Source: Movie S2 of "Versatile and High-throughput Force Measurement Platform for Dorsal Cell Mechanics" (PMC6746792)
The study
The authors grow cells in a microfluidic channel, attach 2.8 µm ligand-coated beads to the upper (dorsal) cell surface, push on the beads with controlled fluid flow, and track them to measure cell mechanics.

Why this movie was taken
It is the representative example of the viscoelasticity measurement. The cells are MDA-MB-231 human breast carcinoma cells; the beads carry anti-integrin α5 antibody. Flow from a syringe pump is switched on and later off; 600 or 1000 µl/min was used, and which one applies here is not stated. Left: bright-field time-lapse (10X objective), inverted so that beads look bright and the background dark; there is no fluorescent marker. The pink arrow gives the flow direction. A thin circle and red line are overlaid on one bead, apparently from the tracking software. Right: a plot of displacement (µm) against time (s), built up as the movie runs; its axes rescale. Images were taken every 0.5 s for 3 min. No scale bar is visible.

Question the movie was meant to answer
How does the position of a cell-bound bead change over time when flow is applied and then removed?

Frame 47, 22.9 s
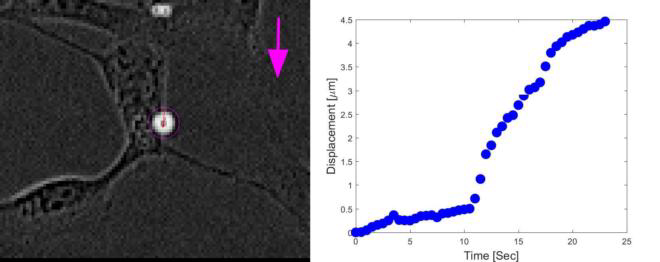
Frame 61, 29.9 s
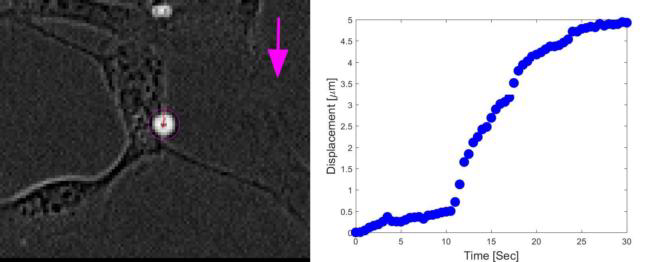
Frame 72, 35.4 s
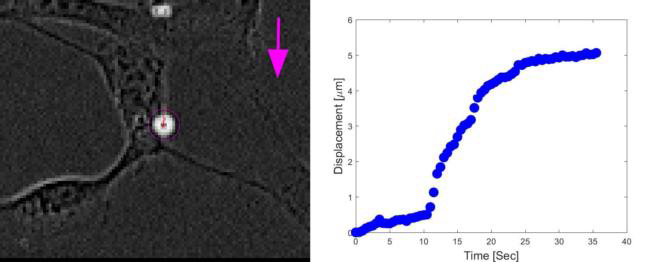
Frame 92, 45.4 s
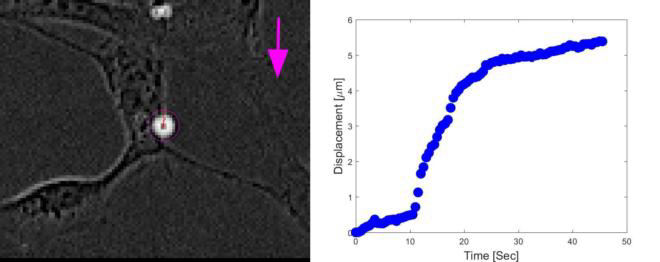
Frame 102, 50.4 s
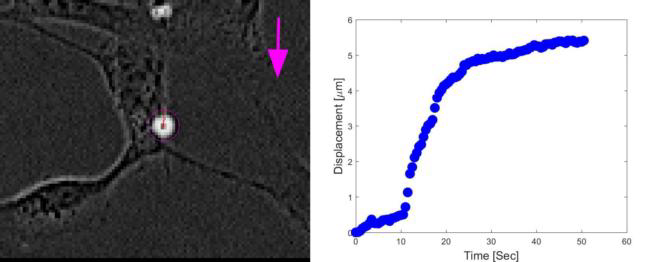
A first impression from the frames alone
The recoil is not the mirror image of the loading creep, so the linkage fails a simple linear-superposition test. Frames: about 10 s after the main displacement begins, the bead has gained about 3.7 µm. About 10 s after reversal it has returned only about 1.2-1.3 µm, and it still lies about 2.85 µm out after 59 s. Established: for a linear viscoelastic material under a step load on and off, recovery can be predicted by subtracting the loading curve from the extrapolated creep. Inference: reading the plot this way predicts a position near 2.1 µm 10 s after unloading and near 1 µm after 59 s, against observed positions of about 4.5 and 2.85 µm. The mismatch is far above tracking wobble. The recoil also follows roughly one fading process (time constant near 23 s, offset near 2.6 µm), whereas the creep spans seconds to more than a minute. The linkage may have been remodelled under load (crosslinks rebound in new positions, integrins clustered or reinforced), or the bead may have slipped. A spring-dashpot fit to loading alone would miss this.

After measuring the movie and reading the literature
Pushed bead returns too slowly and incompletely
In one movie of one bead on one cancer cell, the bead moves out within seconds under flow but creeps only about halfway back in the minute after shut-off, which a simple linear spring-and-dashpot cell under on/off flow would not do, although the flow itself was never recorded.

The test that would settle the cause, a flow record or a second cycle, does not exist for this movie. What follows is one bead and one load.

A bead held by an alpha5-integrin antibody on a breast cancer cell was pushed by flow for about 110 s and released. Independent re-tracking confirms the first reader: it moves out with a time constant of 6.5 s to 5.6 µm, returns with a time constant near 24 s, and is still 2.5 µm out after a minute. Recovery at equal times is 0.31 (10 s) to 0.59 (55 s) of the loading gain; a synthetic linear material under near-step flow gives 0.98 to 0.94. All 12 choices of timing and extrapolation fail superposition.

That does not by itself convict the cell. A pump that stops more slowly than it starts, with some leftover flow, lets a linear cell fit this bead to 1%. The pictures give mixed evidence. The lower-left cell edge starts 3 s after the bead yet recoils in 2.8 s, which argues for quick shut-off; but the bead pair at the image top recoils slowly (15 s), much like the tracked bead, which argues the other way. One drifting particle at 171.5-172.0 s moves at about 95 µm/s, roughly 0.1-0.5% of nominal flow by the paper's channel size, so leftover flow probably does not hold the bead out at the end. Slow decay before that is not excluded: with late flow capped at 2%, a linear model fits the bead to 3.3% rather than 0.8%, which is worse but not absurd.

I favour partly irreversible deformation at about 65%. Where it occurs is untested. The reader blamed the linkage, but the lower-left edge also keeps half its shift, while the pair keeps only 17%. Jerky loading steps and a brightness change fit peeling or rolling of the bead, without proving it. Integrin clustering and crosslink rebinding were not tested. The other two movies hold no comparable release.

The source paper's Fig. 3b plots this very trace and labels its residual displacement, but calls the behaviour typical and fits a linear model. That model's only irreversible element would give about 0.6 µm from late creep, not 2.5 (inference). Partial recovery and plastic deformation of MDA-MB-231 cells are already reported with magnetic tweezers (PMC7417586). It is a real measurement and a caution for the paper's model, but a new case of a known kind.

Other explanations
1. Slow flow decay after shut-off, with a linear cell. On-tau 5 s, off-tau 21 s, 29% residual fits the bead to 1%; the pair's slow recoil favours it. Against: edge recoil tau 2.8 s; particle speed rules out large flow at 171.5 s if it is one particle in both frames; capped fit is worse. Not excluded between 121 and about 170 s: the particle at 141.6 s is in one frame only and gives just a lower bound on speed. As the main cause about 20%; as a contributor to slowness about 40%.
2. Permanent residual flow: would explain why bead, edge and pair each fit with 26-33% residual. Opposed by the one measured particle; about 4%.
3. Linear 4-element material under step load, the paper's model: late creep of 0.005 µm/s over 110 s gives about 0.6 µm of viscous flow, not 2.5. About 3%.
4. Stage drift or migration: sideways drift up to about 0.5 µm exists; in y the upper body ends within about 0.1 µm. About 4%.
5. Active integrin reinforcement or contractility: untested, about 4% as the main cause.

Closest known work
Nearest: PMC7417586 (opened; magnetic tweezers on MDA-MB-231 and other cells, 4.5 µm beads, 1 nN, 2 s). Same: 'cells recovered only partially' after a pulse; superposition equation; recovery parameters differing from creep parameters, shown for collagen gels; plastic deformation by bond rupture proposed. Differs: 2 s pulses and magnetic force. What is left as new: only a 110 s flow load and one trace in which recovery is compared numerically with loading, on one bead.
PMC8144563 (opened): MDA-MB-231, 1 nN for 2 s; creep fitted, relaxation recorded but not fitted.
PMC6746792 (source, opened): same trace, residual named.
Bonakdar 2016 'Mechanical plasticity of cells' is in the PMC7417586 reference list; not found by search, not opened; a lead only. Bausch 1998 seen only as an abstract inside the supplement.

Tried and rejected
Tracking or plotting error: independent track agrees. Choice of on/off time or extrapolation: 12 of 12 combinations fail superposition. Equal hydraulic lag on and off: the synthetic linear material still passes (0.94-0.97), but off-lag 20 s with on-lag 1 s fails (0.28 at 10 s, 0.82 at 55 s), so the reader's test alone is not conclusive. Patches at the left edge, upper left and thin process slipped or drifted in registration and were not used for timing; the lower-left edge was used in y only. Transient-particle search over 362 frames found two clear drifting particles, both after shut-off, none during flow, as expected at high speed; only one gives a speed, assuming frames 345 and 346 show the same particle. A first fitting script failed on bounds and was rerun.

